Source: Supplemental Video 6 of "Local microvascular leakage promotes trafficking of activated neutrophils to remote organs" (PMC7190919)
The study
The authors use confocal intravital microscopy of the cremaster muscle in living, anaesthetised mice to ask whether vascular leakage affects how neutrophils cross the walls of small venules.

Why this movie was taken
It tests an in vivo cell-labelling method. A LysM-EGFP-ki mouse (GFP-bright neutrophils) received local IL-1β for 2 h; at 90 min, biotinylated anti-Ly6G antibody was injected into the blood to tag circulating neutrophils. The exposed muscle was then superfused with histamine, which induces leakage, together with AF647-streptavidin, which binds biotin and is applied from the tissue side. Blue: neutrophils. Green: endothelial cell junctions of a postcapillary venule (AF555-anti-CD31). Red: AF647-streptavidin. The movie opens with a text card; the related figure uses luminal and cross-sectional views. A printed clock, apparently minutes:seconds, reads 48:52 in the last frame. Scale and frame interval are not stated.

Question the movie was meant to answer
How does the tracked neutrophil move relative to the endothelium, and when and on which part of it, if any, does streptavidin signal appear?

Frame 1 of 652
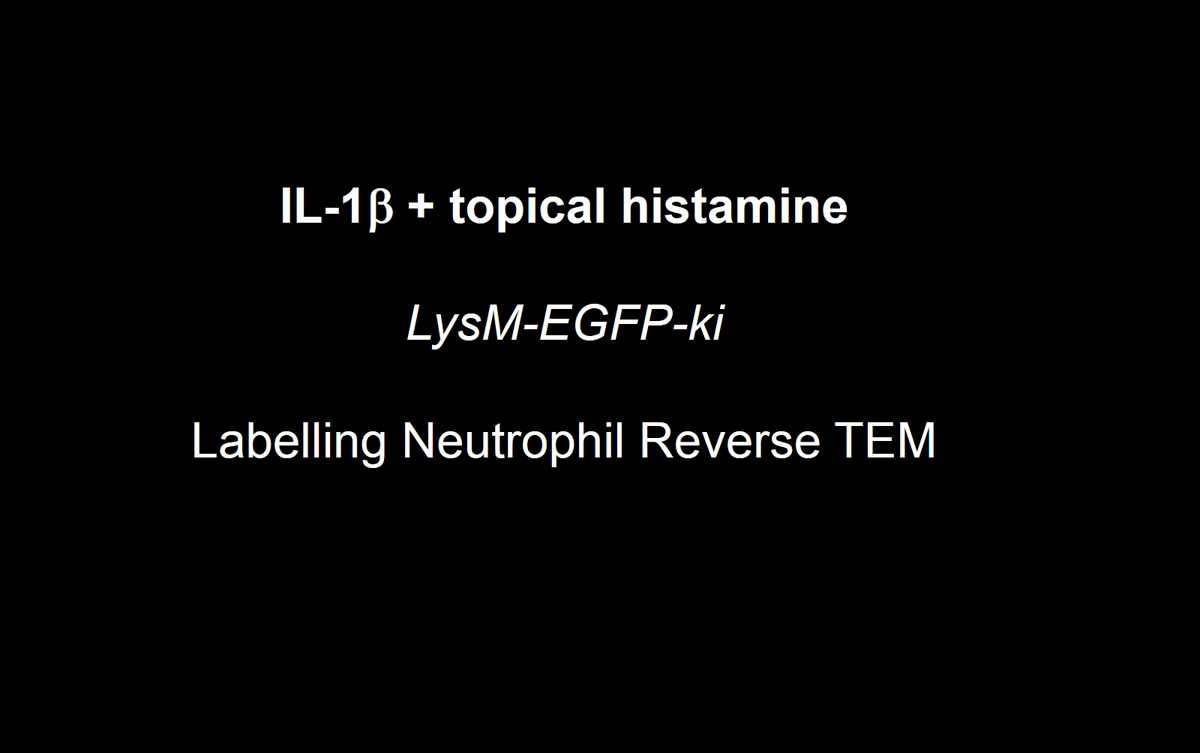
The system is an inflamed postcapillary venule, the vessel segment where neutrophils normally leave the blood. Its endothelial cells meet at junctions rich in CD31, backed by pericytes and basement membrane. From other work, IL-1β makes this endothelium display adhesion molecules and chemokines, so neutrophils arrest, crawl on the luminal surface and squeeze out, mostly between endothelial cells. Histamine acts on endothelial receptors to loosen VE-cadherin junctions, letting plasma proteins leak. Some neutrophils that enter a junction turn back into the blood, which is called reverse transendothelial migration (TEM).

The labelling works as a two-part tag. Circulating neutrophils should carry biotinylated anti-Ly6G, while streptavidin waits on the tissue side, so a neutrophil should bind it only where its surface meets fluid from beyond the endothelium. A cell that reached the junction and returned would then carry the mark into the lumen. One caveat is that leaky junctions might also let streptavidin seep inward, so where and when the signal first appears on the cell matters.

No tissue is visible yet: this frame is a text card naming IL-1β plus topical histamine, the LysM-EGFP-ki mouse and reverse TEM labelling. The card states the authors' reading; neutrophil behaviour, junction state and streptavidin binding remain to be seen.

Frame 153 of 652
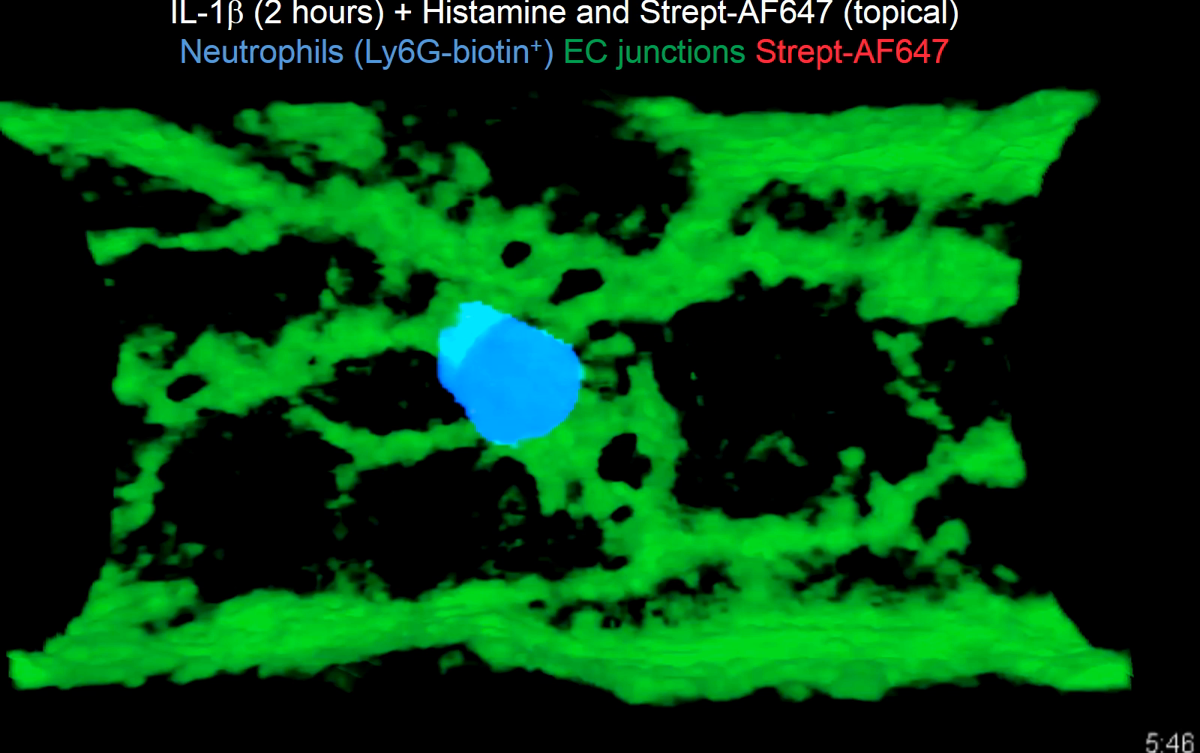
A single neutrophil now lies at the venule wall, over a region where the CD31-rich borders of several endothelial cells converge. The large unlabelled areas are mostly endothelial cell bodies, since CD31 is concentrated at their edges, so they are not leaks. Several small round gaps within the junctional bands near the neutrophil could be local openings, but one time point cannot separate histamine-loosened contacts, neutrophil passage sites and patchy staining.

The neutrophil is compact and rounded, without a long trailing tail, which fits a cell that is arrested or probing the junction. One edge has a sharply bounded zone where its signal appears to blend with CD31. That end may be entering or passing beneath the junction, though overlap in the 3D rendering could look the same.

At 5:46 no streptavidin is visible on the cell. Its biotin has therefore probably met little tissue-side reagent, and any leak has not yet visibly tagged it from the lumen.

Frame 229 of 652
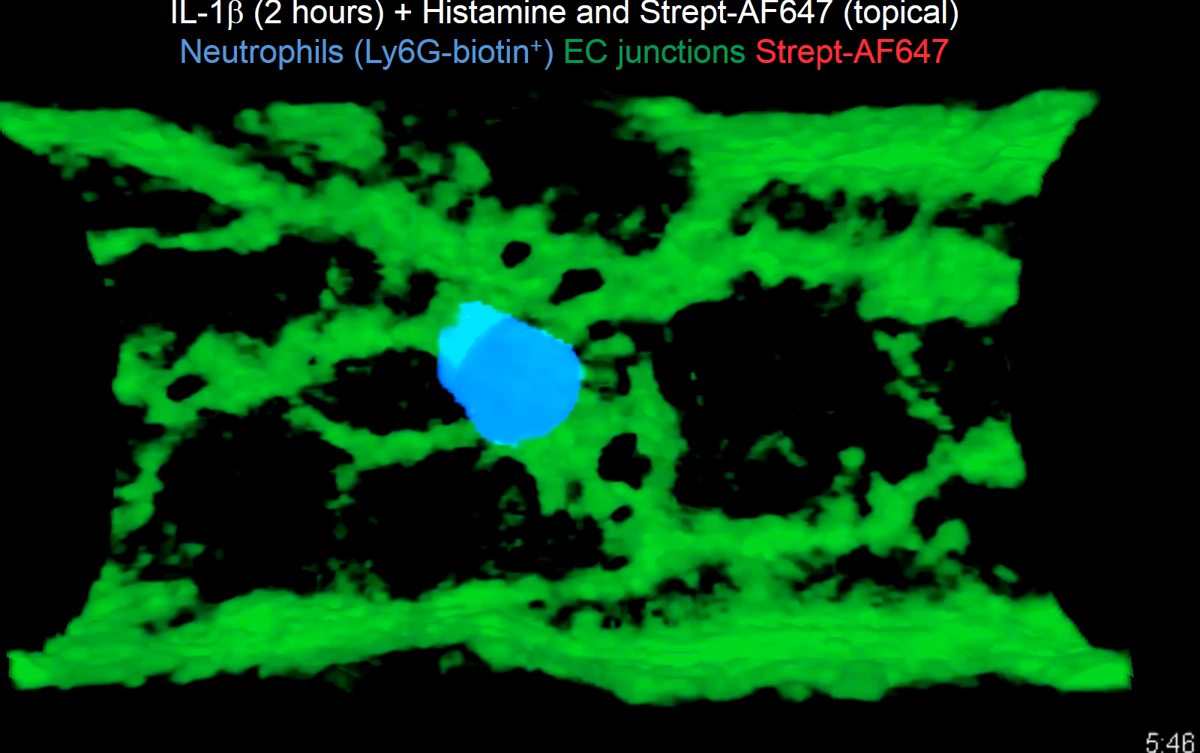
No biological time has passed: the clock still reads 5:46, so this is the same moment held on screen. The neutrophil's identical position and rounded shape therefore say nothing about whether it is firmly arrested, and the unchanged gaps in the CD31-rich junctions say nothing about whether histamine-opened contacts are stable or resealing.

The moment does serve as a baseline. The neutrophil overlaps a meeting place of endothelial borders and has no visible streptavidin on it. Any later signal can be compared with this state, especially whether it begins on the end that appears to blend with the junction, as local exposure to tissue-side fluid would predict, or all over the cell, as reagent seeping into the lumen might produce.

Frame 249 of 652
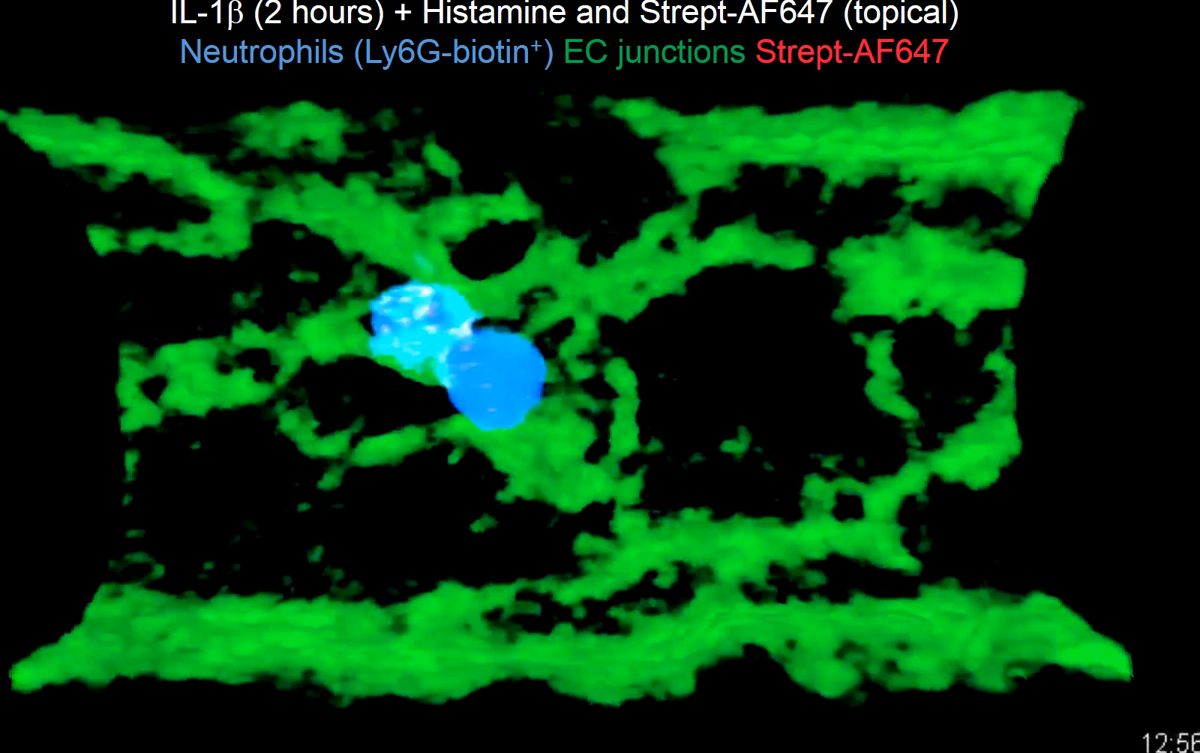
The neutrophil appears to be pushing through the endothelium: its mass is moving from the lobe facing the lumen into the part that blends with CD31. By 6:48 that part had grown, and by 12:56 the cell is an hourglass, with a smaller luminal lobe joined by a narrow waist to a rounded lobe apparently beneath the junction. This supports entry rather than mere overlap, though a second neutrophil behind the first is not excluded. In other work, actomyosin squeezes the cell body through such tight pores.

The first pale streak appears on the far end by 6:48, more by 7:49, and specks spread over that lobe by 12:56, with only faint ones on the luminal lobe. They are probably streptavidin bound to biotin on the surface exposed to tissue fluid, favouring local tagging over reagent seeping into the lumen, although rendering highlights could contribute.

A neighbouring CD31-poor gap has widened about sevenfold in area since 5:46, perhaps as histamine loosens contacts. The view is identical from 7:49 to 11:54, probably a repeated image, so a pause cannot be inferred and the main shift is unresolved.

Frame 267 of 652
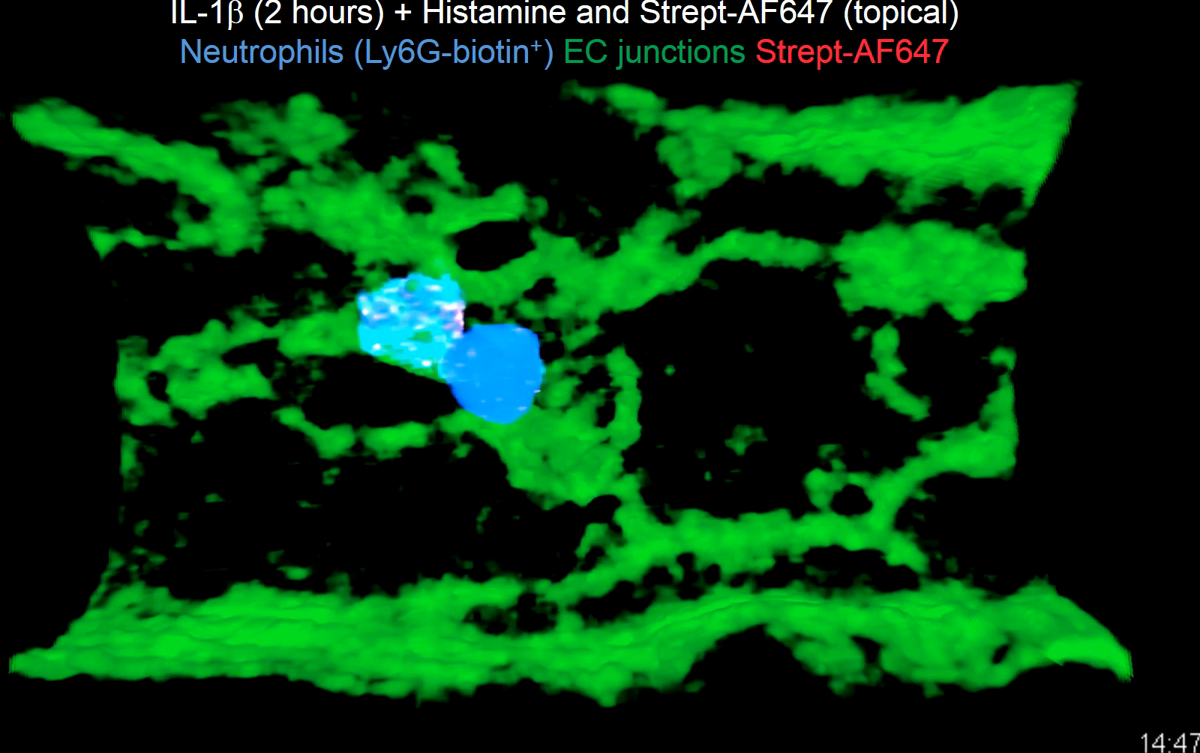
The neutrophil remains straddling the junction, with its far lobe enlarging beneath the endothelium while the luminal lobe stays about the same size. By 13:57 the far lobe is broader and squarer, probably as it spreads in the tight space between endothelium and pericytes or basement membrane. Small CD31 patches now overlie it, which supports a position under the junction. Because the luminal lobe did not visibly shrink, this step shows no clear transfer of cell mass, and two touching neutrophils remain possible.

Specks on the far lobe are brighter, and some near the waist now look faintly tinged with streptavidin, strengthening the case for tagging over plain rendering highlights. The luminal lobe stays nearly clean, which argues against much reagent in the blood. The neighbouring CD31-poor gap is slightly flatter but keeps about nine tenths of its widened area, so the opening in the junctional pattern persists. The picture at 14:47 repeats 13:57, so it shows no real pause.

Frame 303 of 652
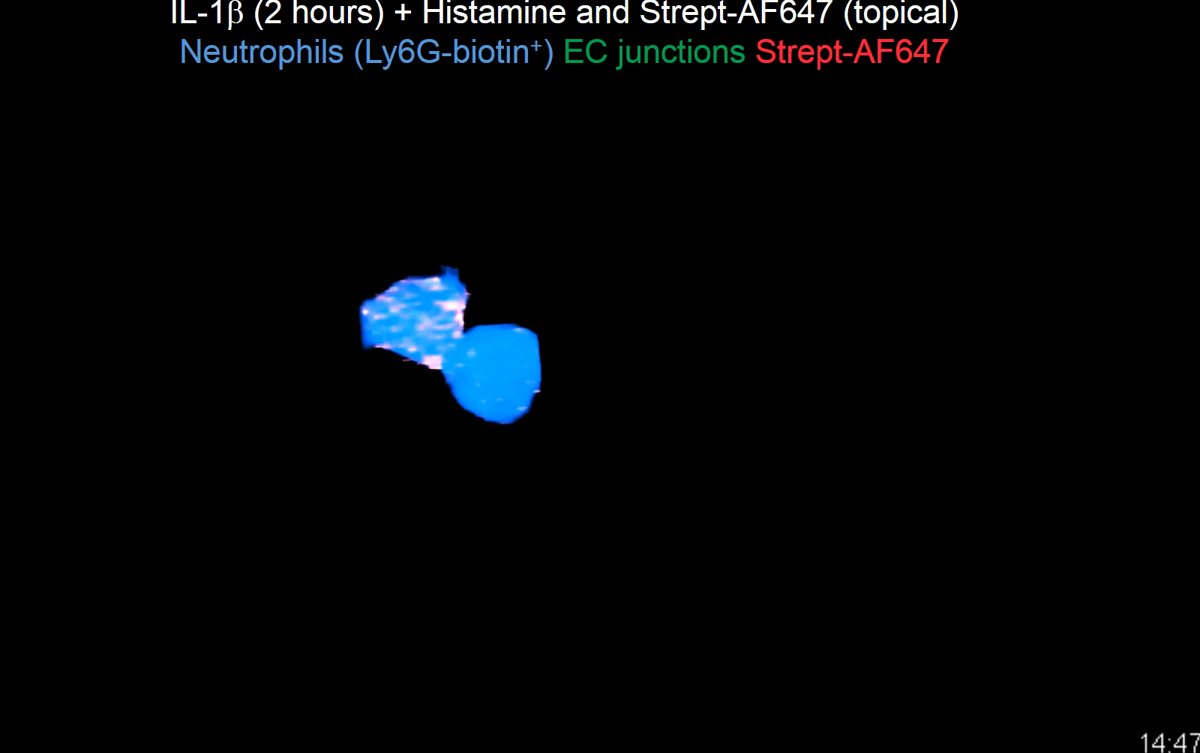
No biological time has passed at 14:47. The CD31 channel has been hidden, so its disappearance is not junction loss, and the neutrophil can be seen without the endothelium. The far lobe still carries many pale pink patches, densest along the side leading to the waist, while the luminal lobe has only a few faint specks. Because the patches persist without CD31, overlap with the junction did not create them, which makes streptavidin on the surface beyond the endothelium the likelier reading.

The sharp drop in signal at the waist fits a lower reagent concentration on the blood side, where flow would dilute any streptavidin that enters, so it does not by itself show that the junction is sealed around the cell. Streptavidin has several biotin-binding sites, so it may also cluster Ly6G and slow its spread to the luminal side. Two touching neutrophils, only one exposed, would look similar.

The far lobe is irregular, with a small protrusion at its far edge and a taper toward the waist, so the squarer outline I took as spreading was partly CD31 overlap.

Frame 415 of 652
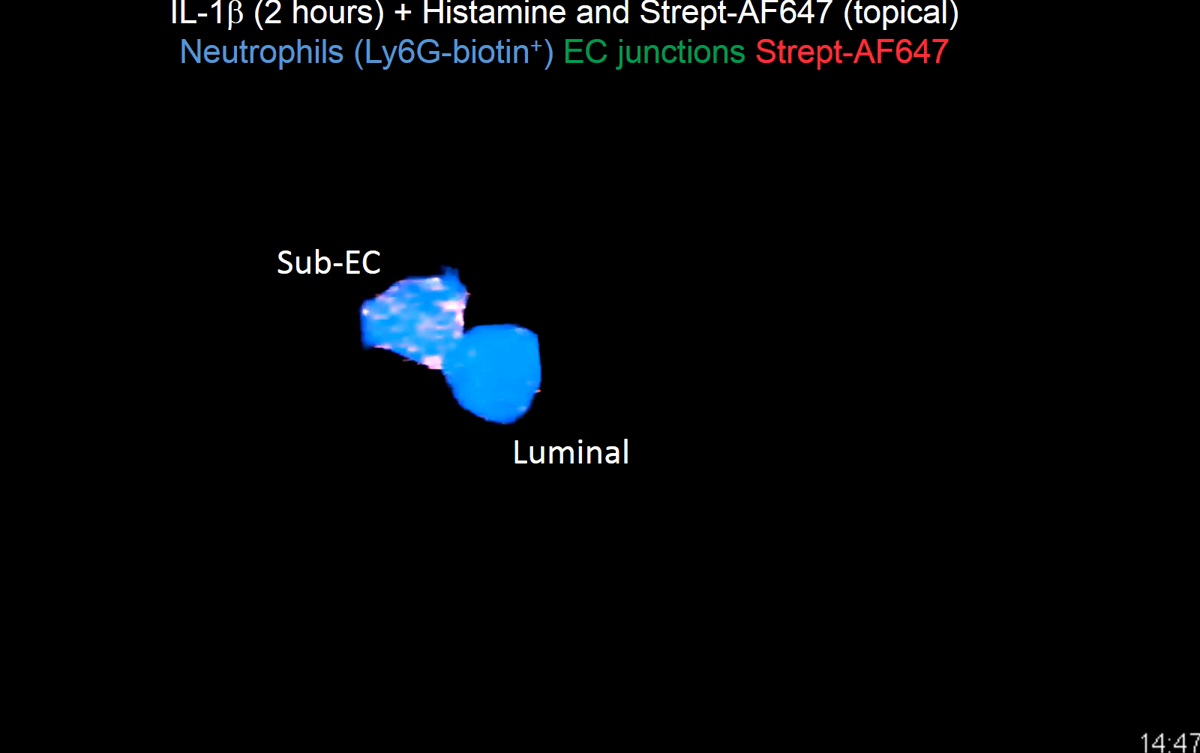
The neutrophil has not moved, because the clock stays at 14:47, but the streptavidin signal shown briefly by itself settles what its patches are. They match the pale patches on the far lobe, so those are chiefly streptavidin rather than the rendering highlights I had allowed for. The authors label this lobe sub-endothelial and the other luminal, which agrees with the earlier reading.

Streptavidin is strongly polarised: dense clumps cover the sub-endothelial lobe, especially beside the waist, while the luminal lobe carries only a few isolated specks. This fits biotin-anti-Ly6G meeting reagent mainly beyond the endothelium. The few luminal specks could be tagged Ly6G that drifted past the waist, slight inward leakage or noise. Clumping probably reflects cross-linking of Ly6G, though internalised complexes are possible. Almost no signal lies off the cell, suggesting selective binding unless the display was masked to neutrophils.

Two touching cells remain possible, and return to the lumen is not yet shown.

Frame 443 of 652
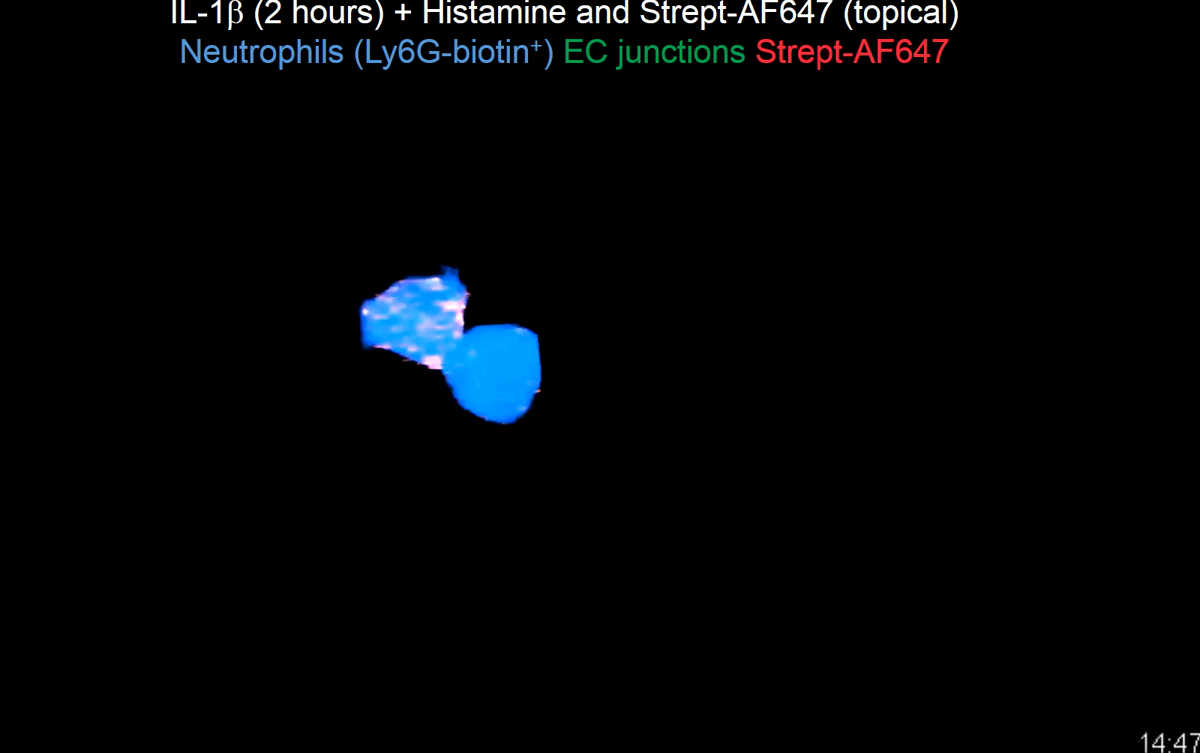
The neutrophil has not changed, because the clock still reads 14:47 and only the authors' labels have gone. Streptavidin is still dense on the sub-endothelial lobe and nearly absent from the luminal one, but a held image cannot show whether that polarity is stable.

A clean luminal lobe does not mean that the junctions are closed to inward traffic. The authors describe a companion movie, in a venule treated the same way, as showing a small interstitial dextran passing through leaky junctions into the blood, so some streptavidin may enter too. Flow would dilute it, which probably keeps blood-side labelling weak; with this method in ischaemia-reperfusion, luminal neutrophils stayed low in streptavidin and cells that had breached junctions were high (PMC8284598).

The next movement should be informative. If this is one neutrophil reversing, the tagged surface should pass back into the lumen with its streptavidin. If it continues outward, the clean lobe should gain tag as it crosses. If two cells are touching, they may separate into one tagged and one clean cell.

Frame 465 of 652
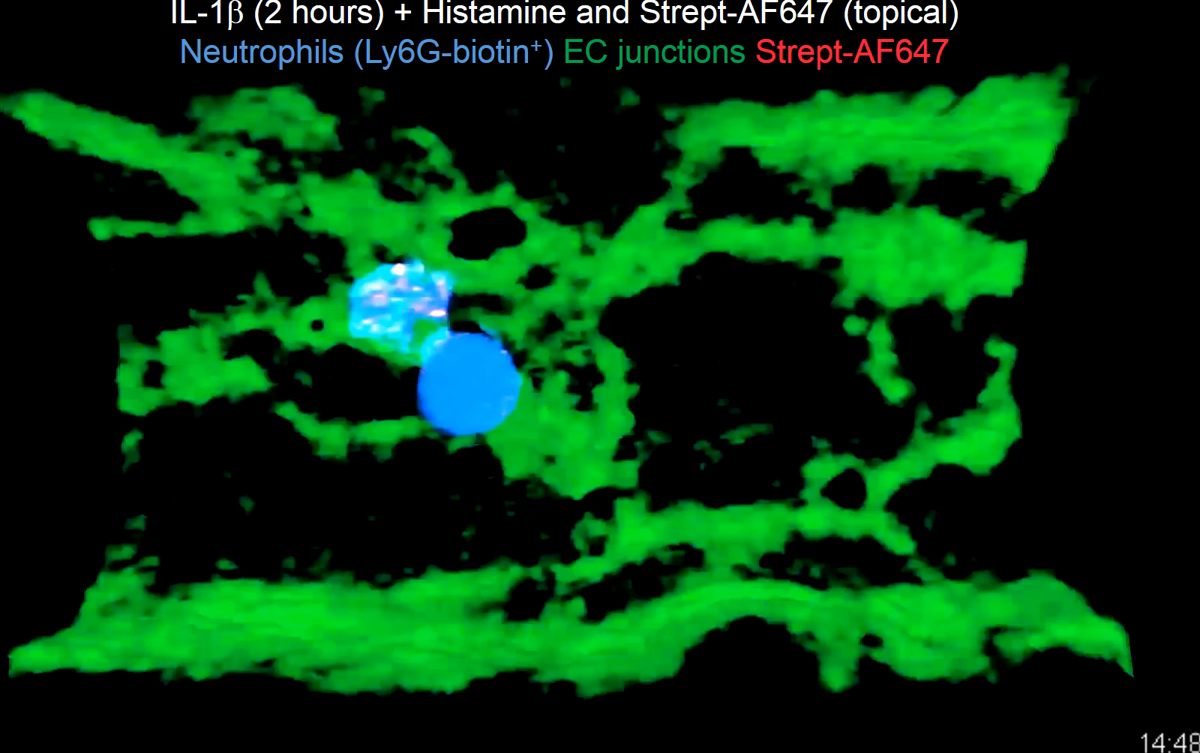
The neutrophil still straddles the junction, but its luminal lobe has rounded into a smooth, nearly spherical body. CD31 has been switched back on in the display. It tints the sub-endothelial lobe and lies over the side near the waist, while the luminal lobe stands clear in front, which again places the two lobes on opposite sides of the endothelium. A narrow neck joins them, favouring one cell over two touching cells.

Rounding could mean that the luminal part has stopped spreading on the wall, or that cortical tension and contraction in the neck are pushing cytoplasm toward the lumen, an early step in reversal. The sub-endothelial lobe has not clearly shrunk, so reversal remains a guess. Streptavidin stays on that lobe and the luminal surface is almost clean, so tagged membrane has not visibly returned.

The clock reads 14:48, but earlier images changed roughly once a minute, so this reshaping may not have taken only one second.

